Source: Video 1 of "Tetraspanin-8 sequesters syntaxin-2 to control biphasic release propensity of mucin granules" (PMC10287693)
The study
The authors use HT29-N2 cells, a human cancer-derived line that differentiates into mucin-secreting cells, to study how plasma-membrane proteins, including tetraspanin-8 and syntaxins, take part in basal and agonist-stimulated mucin secretion.

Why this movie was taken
It is part of the characterisation of a CRISPR/Cas9 line in which the MUC5AC gene carries a C-terminal superfolder GFP tag under endogenous regulation; no other gene is described as altered in this line. Live spinning disk confocal imaging; each frame is a maximum projection of a z-stack. White signal is mucin-5AC·GFP; each white dot is a mucin granule. Two panels: left, cells filmed for 5 min without stimulation, then given ATP (100 µM final according to the methods) at time 0, when the label changes to a red "ATP"; right, cells labelled "No Stimulation" throughout. One image every 20 s; the printed clock (left panel, min:s) runs from -05:00 to 28:00. Scale bar 10 µm.

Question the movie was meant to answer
Does the mucin-5AC·GFP signal change after ATP is added, compared with unstimulated cells, and if so when and where?

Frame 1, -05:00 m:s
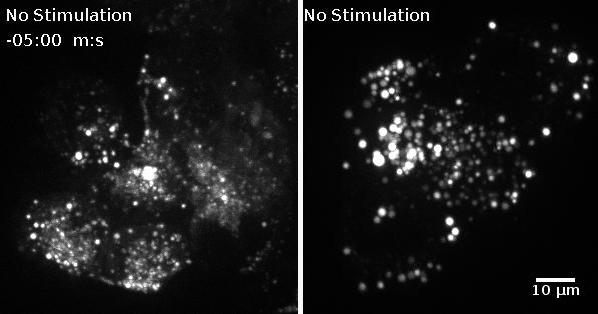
These goblet-like HT29-N2 cells make the gel-forming mucin MUC5AC, pass it through the ER and Golgi, and store it condensed in secretory granules, with calcium and low pH helping keep the polymers compact. In mucin-secreting cells generally, a few granules fuse continuously at a low basal rate. Extracellular ATP can trigger a larger burst, typically through P2Y2 receptors, phospholipase C and a cytosolic calcium rise that promotes SNARE-driven fusion with the plasma membrane. Once a granule opens, its mucin hydrates, swells and disperses. Because the tag sits on the endogenous mucin, the movie tests whether ATP empties this native store beyond basal turnover.

Five minutes before ATP, both groups are loaded and at rest. Discrete mucin-5AC·GFP granules, many roughly a micrometre across, crowd some cells and are sparse in others, so neighbours probably differ in differentiation or filling. The left-hand cells hold many small granules over a fine haze, perhaps mucin still in the biosynthetic pathway; the control cells hold larger, better separated ones, and the brightest clumps may be clustered or overlapping granules. With this baseline difference, each group is best judged against its own start. The projection merges depths, so docked granules cannot be told from deep ones.

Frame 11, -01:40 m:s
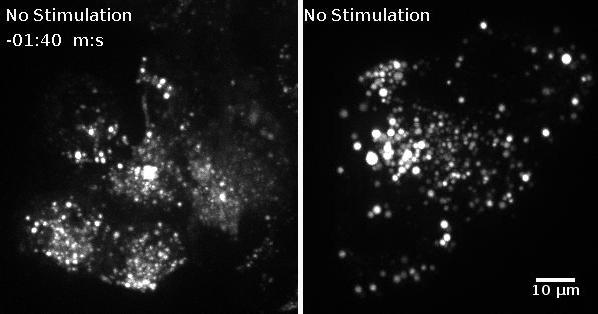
Both groups keep their mucin stores over these 3 min 20 s without agonist, so basal secretion is slow compared with the number of stored granules. The left-hand cells stay packed with mucin-5AC·GFP granules over the same fine haze, and the control cells keep nearly all their large, bright granules. No cell visibly empties. A few fusions could still go unnoticed, because a granule lost from a crowded cell looks much like one that has slipped behind another in the projection.

The granules are not frozen in place. In the crowded control cells they change neighbours over distances of about a granule's width, while isolated ones mostly keep their arrangement. This is probably constrained jostling within the cytoskeleton, with occasional short motor-driven moves, rather than export. The control granules also shift together by a micron or two, which is drift of the field or slow cell movement, not transport. This steadiness gives the baseline for judging any loss after ATP.

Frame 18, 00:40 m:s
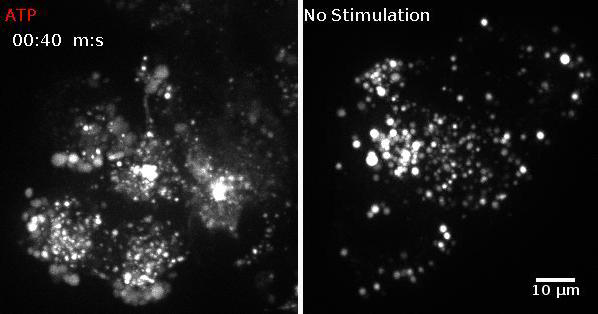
ATP has triggered a rapid burst of mucin release. The left-hand cells still look at rest at 00:20, but by 00:40 rounded, softer bodies of mucin-5AC·GFP, about 2–4 µm across, crowd the margins of several granule clusters. At the lower cells they reach some 4–6 µm beyond the former outer edge of the granules, into space that held almost no signal, so extrusion is likelier than swelling inside the cell, although no membrane is marked. Condensed granules have probably fused with the plasma membrane, letting their mucin shed calcium and protons, take up water and expand into plumes that cling near their exit sites.

The field's mucin-5AC·GFP signal rises by about a quarter within these 20 s, too fast for new synthesis. GFP freed from acidic granules probably brightens, and clipped bright granules may add to the rise by spreading, so more signal need not mean more mucin.

The response is partial and uneven. Many compact granules remain, and the central cell's store changes little, whereas its hazy neighbour gains an intense patch, perhaps mucin neutralised in a confined space. The unstimulated cells keep their compact granules and form no plumes.

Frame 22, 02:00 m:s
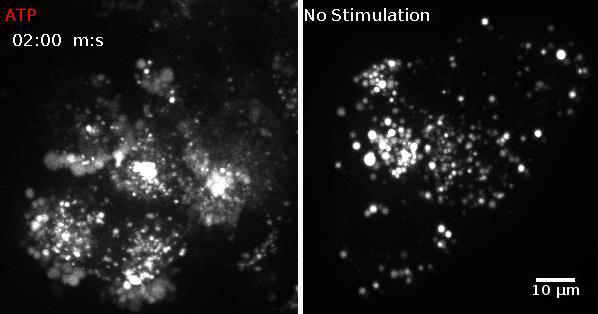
Release continues at individual sites, and one granule now shows the probable sequence. At the edge of the central cell, a compact mucin-5AC·GFP granule stays about 1.3 µm wide until 01:20. By 01:40 it is still round but about 2.1 µm wide and carries roughly three times the signal, and by 02:00 an irregular, elongated plume has replaced it, most of its mucin lying 2–3 µm away. A fusion pore probably opened first, letting protons and calcium out, so the GFP brightened and the mucin took up water. The swollen matrix then streamed out along the cell border. The displacement strengthens the case for exocytosis over swelling inside an intact granule.

The burst itself was short: about three quarters of the field's rise in signal had come by 00:40, and it levels off by 02:00. Earlier-released bodies beside the upper-left cell swell against one another into a band about 4 µm thick but keep visible lobes, so the gels abut without clearly fusing. The hazy neighbour's patch grew brighter until about 01:20 and then holds. Most cells still hold many compact granules, so ATP has mobilised only part of the store. The unstimulated cells show only small rearrangements.

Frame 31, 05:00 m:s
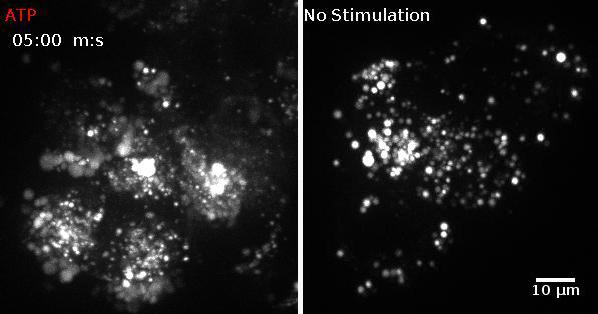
The release burst has subsided: the field's signal levels off, and few clear new plumes form over these three minutes although many compact granules remain. One late event stands out. In the hazy neighbour, a body about 3 µm across lights up at the upper edge of the bright patch at 02:20, within a single 20 s interval, and stays bright; this probably reports another granule opening or neutralising. In airway goblet cells, ATP likewise gives a burst of under a minute and then a low plateau, but there it nearly empties the cell [PMC4449158]. These cells keep most of their store, so exhaustion of all granules cannot explain the stop. Fading calcium, receptor desensitisation, ATP breakdown or a spent release-ready pool could, and the movie cannot separate them.

Released mucin is now relaxing. The irregular plume beside the central cell rounds up by 02:20, about 3 µm from its granule's former site, then softens slowly, as expected if its gel keeps hydrating. Older plumes stay lobed at the cell margins, held by the gel's cohesion or a confined space.

The hazy neighbour's patch thus comes to hold two intense lobes, and some of its bodies may be retained granules. Unstimulated cells keep their granules, with only small shifts.

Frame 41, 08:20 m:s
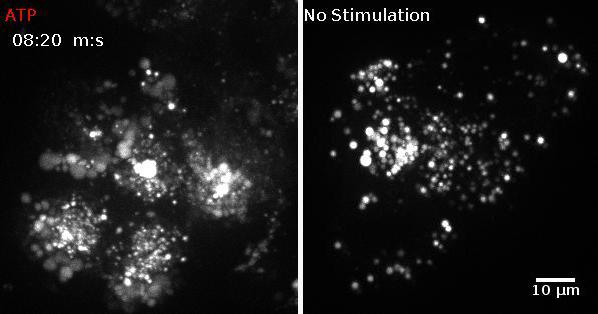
The stimulated cells have settled into a slow phase, keeping most of their remaining mucin-5AC·GFP granules, with no clear new burst of plumes. If ATP is still present, signalling has probably adapted or the release-ready pool is spent; basal-rate fusion could continue unnoticed.

Released mucin stays put. The lobed bodies beside the upper-left and lower-left cells, and the elongated plume above the central cell, keep roughly their places over 3 min 20 s. Swelling is not quite finished at the upper-left band, whose outer lobe grows from about 4.2 to 4.7 µm while dimming by about a tenth; hydration spreading the same mucin through a larger volume would do this. Cohesion or confinement, rather than free diffusion, governs what remains.

The hazy neighbour changes most. Its two intense lobes persist until about 07:40; by 08:20 the upper one has shrunk and several smaller bright bodies stand beside and between them, while the lower lobe stays large and gains small bodies at its edge. Clustered granules may be separating, or swollen mucin may be shifting; the projection cannot distinguish them. The central cell's bright clump persists, so it is probably not readily released. Unstimulated cells only rearrange their granules slightly.

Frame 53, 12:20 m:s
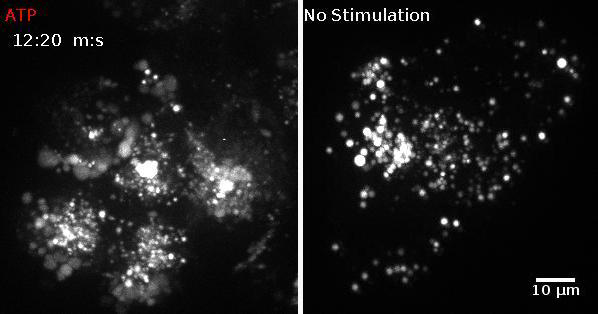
The stimulated cells remain in the slow phase: over these four minutes they keep most of their compact mucin-5AC·GFP granules, and no clear new plumes appear. Mucin released earlier still lies beside the upper-left and lower-left cells, with only small changes in outline. Its bodies keep their size but dim, some by 10–15%, as expected of a cohesive or confined gel that thins slowly in place.

The hazy neighbour is the exception. Its intense core shrinks gradually as the upper part fades, leaving one bright focus among softer rounded bodies. Mucin there may be diluting or its clustered bodies spreading apart; slow release is possible but not shown. The central cell's clump stays bright, so bleaching alone is a poor explanation, although display saturation could hide some loss there.

Unstimulated cells rearrange their store without visibly emptying it. Below the main cluster, two touching granules separate progressively to about 3 µm while staying compact and bright, as expected for intracellular movement rather than exocytosis.

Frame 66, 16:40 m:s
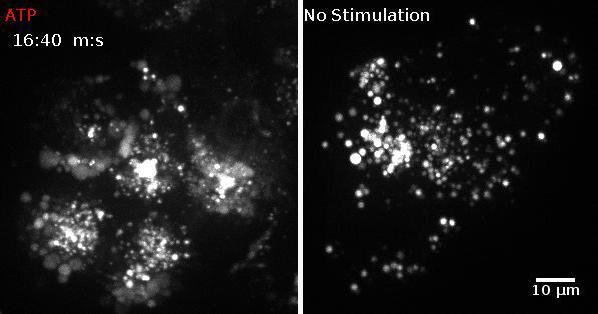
The stimulated cells stay in the slow phase. Compact mucin-5AC·GFP granules remain numerous and no clear plume forms, so more than 16 minutes after ATP most of the store is still unreleased. The released mucin at the cell margins keeps its position and size but goes on losing brightness, by roughly a tenth, so it probably keeps thinning by dilution or slow loss. The central cell's bright clump changes outline repeatedly and ends more irregular, probably because clustered granules rearrange. The hazy neighbour keeps its bright core and softer bodies, so its earlier dilution or spreading has largely slowed.

Unstimulated cells show more intracellular movement. In the upper cluster, a large bright granule passes a smaller one, moving about 4 µm, mostly after 14:20; motor-driven transport is a plausible cause. In the looser part of the main cluster, one granule brightens gradually in place from about 13:00, looking larger while staying compact and forming no plume. It may be rising into better focus, joining another granule or losing some acidity, rather than being released. The separated pair below the main cluster widens to nearly 4 µm around 13:00 and then draws back to about 2 µm, which suggests back-and-forth motion.

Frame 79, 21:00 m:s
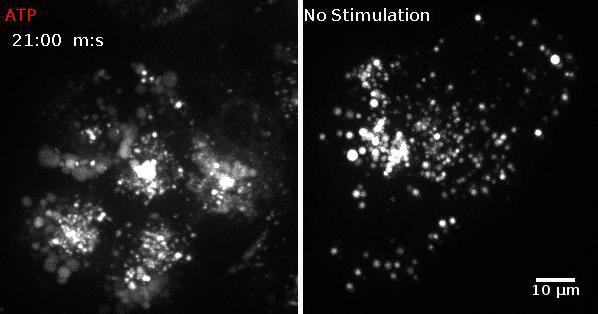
The stimulated cells still keep most of their compact mucin-5AC·GFP granules and form no clear new plumes, so 21 minutes of ATP has not drained the store. The elongated plume above the central cell ends dimmer in roughly its old place, and softer bodies around the hazy neighbour's core also fade, leaving compact granules more distinct. Swollen gel probably keeps diluting slowly. Bleaching is a poor explanation, because the unstimulated cells lose almost no signal and the stimulated cells lost none before ATP, but a small focus change could contribute. The lobed mucin beside the upper-left and lower-left cells persists, dimmer.

The unstimulated cells still move their granules without emptying. The bright granule in the looser part of the main cluster travels about 2.5 µm past its neighbours, mostly by 18:00, then pauses while staying compact. This run-and-stop behaviour fits a short motor-driven move followed by tethering or confinement. The pair below spreads to nearly 3 µm around 19:00, then partly draws back, which supports back-and-forth motion.

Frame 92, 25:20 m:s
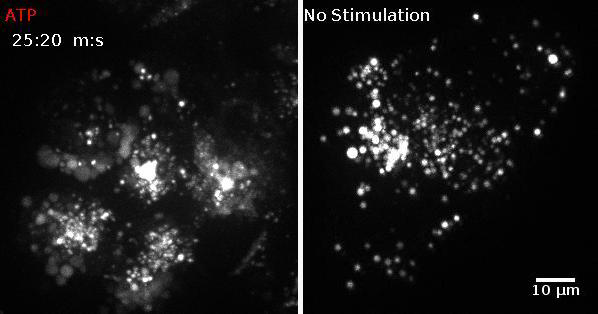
The stimulated cells remain in the slow phase: compact mucin-5AC·GFP granules stay abundant and no clear new plume forms, so 25 minutes after ATP the clearest release is still the initial burst. The slow loss continues, however. Mucin beside the upper-left and lower-left cells keeps its lobed outline but dims by another tenth or so, and the field's signal falls by about 7% while that of the unstimulated cells stays level. Gel is probably still thinning or losing mucin to the medium. The hazy neighbour keeps its bright core, and the central cell's clump stays intense.

The clearest motion is in the unstimulated cells. The bright granule that had paused in the looser part of the main cluster moves on almost 4 µm by 22:20, then reverses and travels some 7 µm back past its starting point by 25:20. It stays compact throughout, so this is intracellular movement, not release. Its earlier tethering or confinement was therefore temporary at most; opposing motors are a plausible cause of the reversal. The pair below narrows slightly, then spreads to about 3.5 µm.

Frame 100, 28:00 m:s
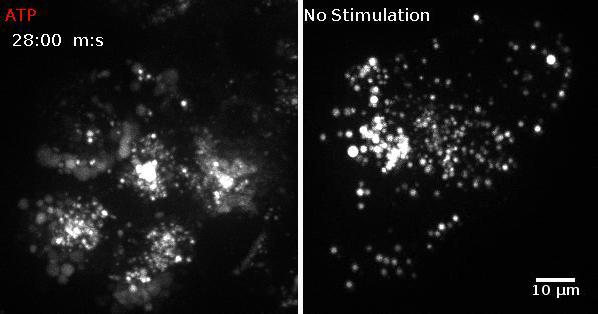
The stimulated cells end the movie still in the slow phase. Compact mucin-5AC·GFP granules remain abundant 28 minutes after ATP, and no clear new plume forms. Even so, about a fifth fewer compact spots can be resolved than before ATP, and fewer still are bright, whereas the unstimulated cells lose none. Unnoticed slow fusion, dimming or loss of focus could each explain this decline. The lobed mucin beside the upper-left and lower-left cells and the elongated plume above the central cell persist at a fraction of their early brightness, so what remains is probably held by gel cohesion or a confined space while the rest dilutes or leaves. The hazy neighbour keeps its bright core within softer material.

The unstimulated cells never produce comparable swollen plumes, which ties the early burst to ATP addition, allowing for their different starting appearance. Their granules still move: the pair below the main cluster widens to about 5 µm by 27:00, then draws back to about 4 µm. The granule that reversed earlier stays nearly in place until about 27:00, dims, and is then hard to tell from its neighbours.

ATP therefore evoked a brief burst of partial release and then a slow decline; whether fading calcium signals or a depleted ready pool ended the burst remains unresolved.

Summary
Goblet-like HT29-N2 cells store endogenous mucin-5AC·GFP condensed in secretory granules. From -05:00 to 0, both groups kept these stores without visible emptying, so basal secretion was slow relative to the stock. By 00:40 after ATP, swollen, softer mucin bodies 2–4 µm across crowded the margins of several cells, at the lower cells 4–6 µm beyond the former granule edge. One granule at the central cell's edge swelled from 1.3 to 2.1 µm and brightened about threefold by 01:40, then became a plume displaced 2–3 µm by 02:00. This fits pore opening, loss of protons and calcium, and hydration of the mucin. Known purinergic–calcium–SNARE signalling, with calcium entry in this cell line depending on TRPM5 and a sodium–calcium exchanger [PMC3667631], probably drives it, but none of those steps is visible here.

The burst was largely over by 02:00, with a further sudden brightening in the hazy neighbour at 02:20. Until 28:00 the stimulated cells kept many compact granules and formed no clear new plumes, while released mucin stayed beside them and dimmed steadily. Adaptation of signalling or exhaustion of a release-ready pool could explain the stop. Unstimulated cells moved granules about without visibly emptying.

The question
Yes: ATP changes the mucin-5AC·GFP signal. The stimulated cells still look at rest at 00:20; by 00:40 swollen mucin appears, mainly at cell margins, and the field's signal above background has risen by about a quarter. It peaks about a third above rest near 02:00, then falls back almost to its starting level by 28:00. The unstimulated field loses only about 2–3% over the whole movie and forms no comparable plumes. The -05:00 and 02:00 frames show the change best; 28:00 shows that the release was partial.

The movie answers when and where clearly, but how much only partly. The rise is too fast for synthesis, so GFP probably brightens as granules neutralise; bright granules are clipped, the projection hides depth, and the groups began with different granule populations. The later fall is not simple bleaching, as the same cells lost no signal before ATP, but dilution, loss to the medium, slow further release and focus change are not separated. Each condition is one field, and without a vehicle addition, mechanical stimulation by added fluid cannot be excluded.

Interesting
First, released mucin keeps separate lobes beside the cells from about 02:00 to 28:00, yet loses a half to two thirds of its brightness. Swelling may be limited by cohesion, calcium or a confined space, perhaps even by membrane around open granules, while mucin dilutes or leaks away. The persistence and dimming are clear, the cause uncertain. An extracellular dye, a membrane marker, and calcium chelation or added bicarbonate would separate these.

Second, the hazy neighbour gains an intense patch by 00:40, where few comparably bright granules stood before, and a second bright body at 02:20; the patch later resolves into rounded bodies. Acid-dimmed mucin may have been unmasked, or granules may have gathered or fused together. I am moderately sure of the change, not of its cause. Ammonium chloride, a pH-insensitive second tag and faster z-stacks would test this.

Third, the release stays partial. In airway goblet cells, ATP at the same dose gives a burst of under a minute that nearly empties the cell [PMC4449158]; here the burst is as brief, but most compact granules remain. Perhaps only a small pool is docked and primed in these cells. I am confident the release is partial in this field, less so of the reason. A second ATP dose, or ionomycin after ATP, with calcium imaging would show whether signalling or granule readiness is limiting.

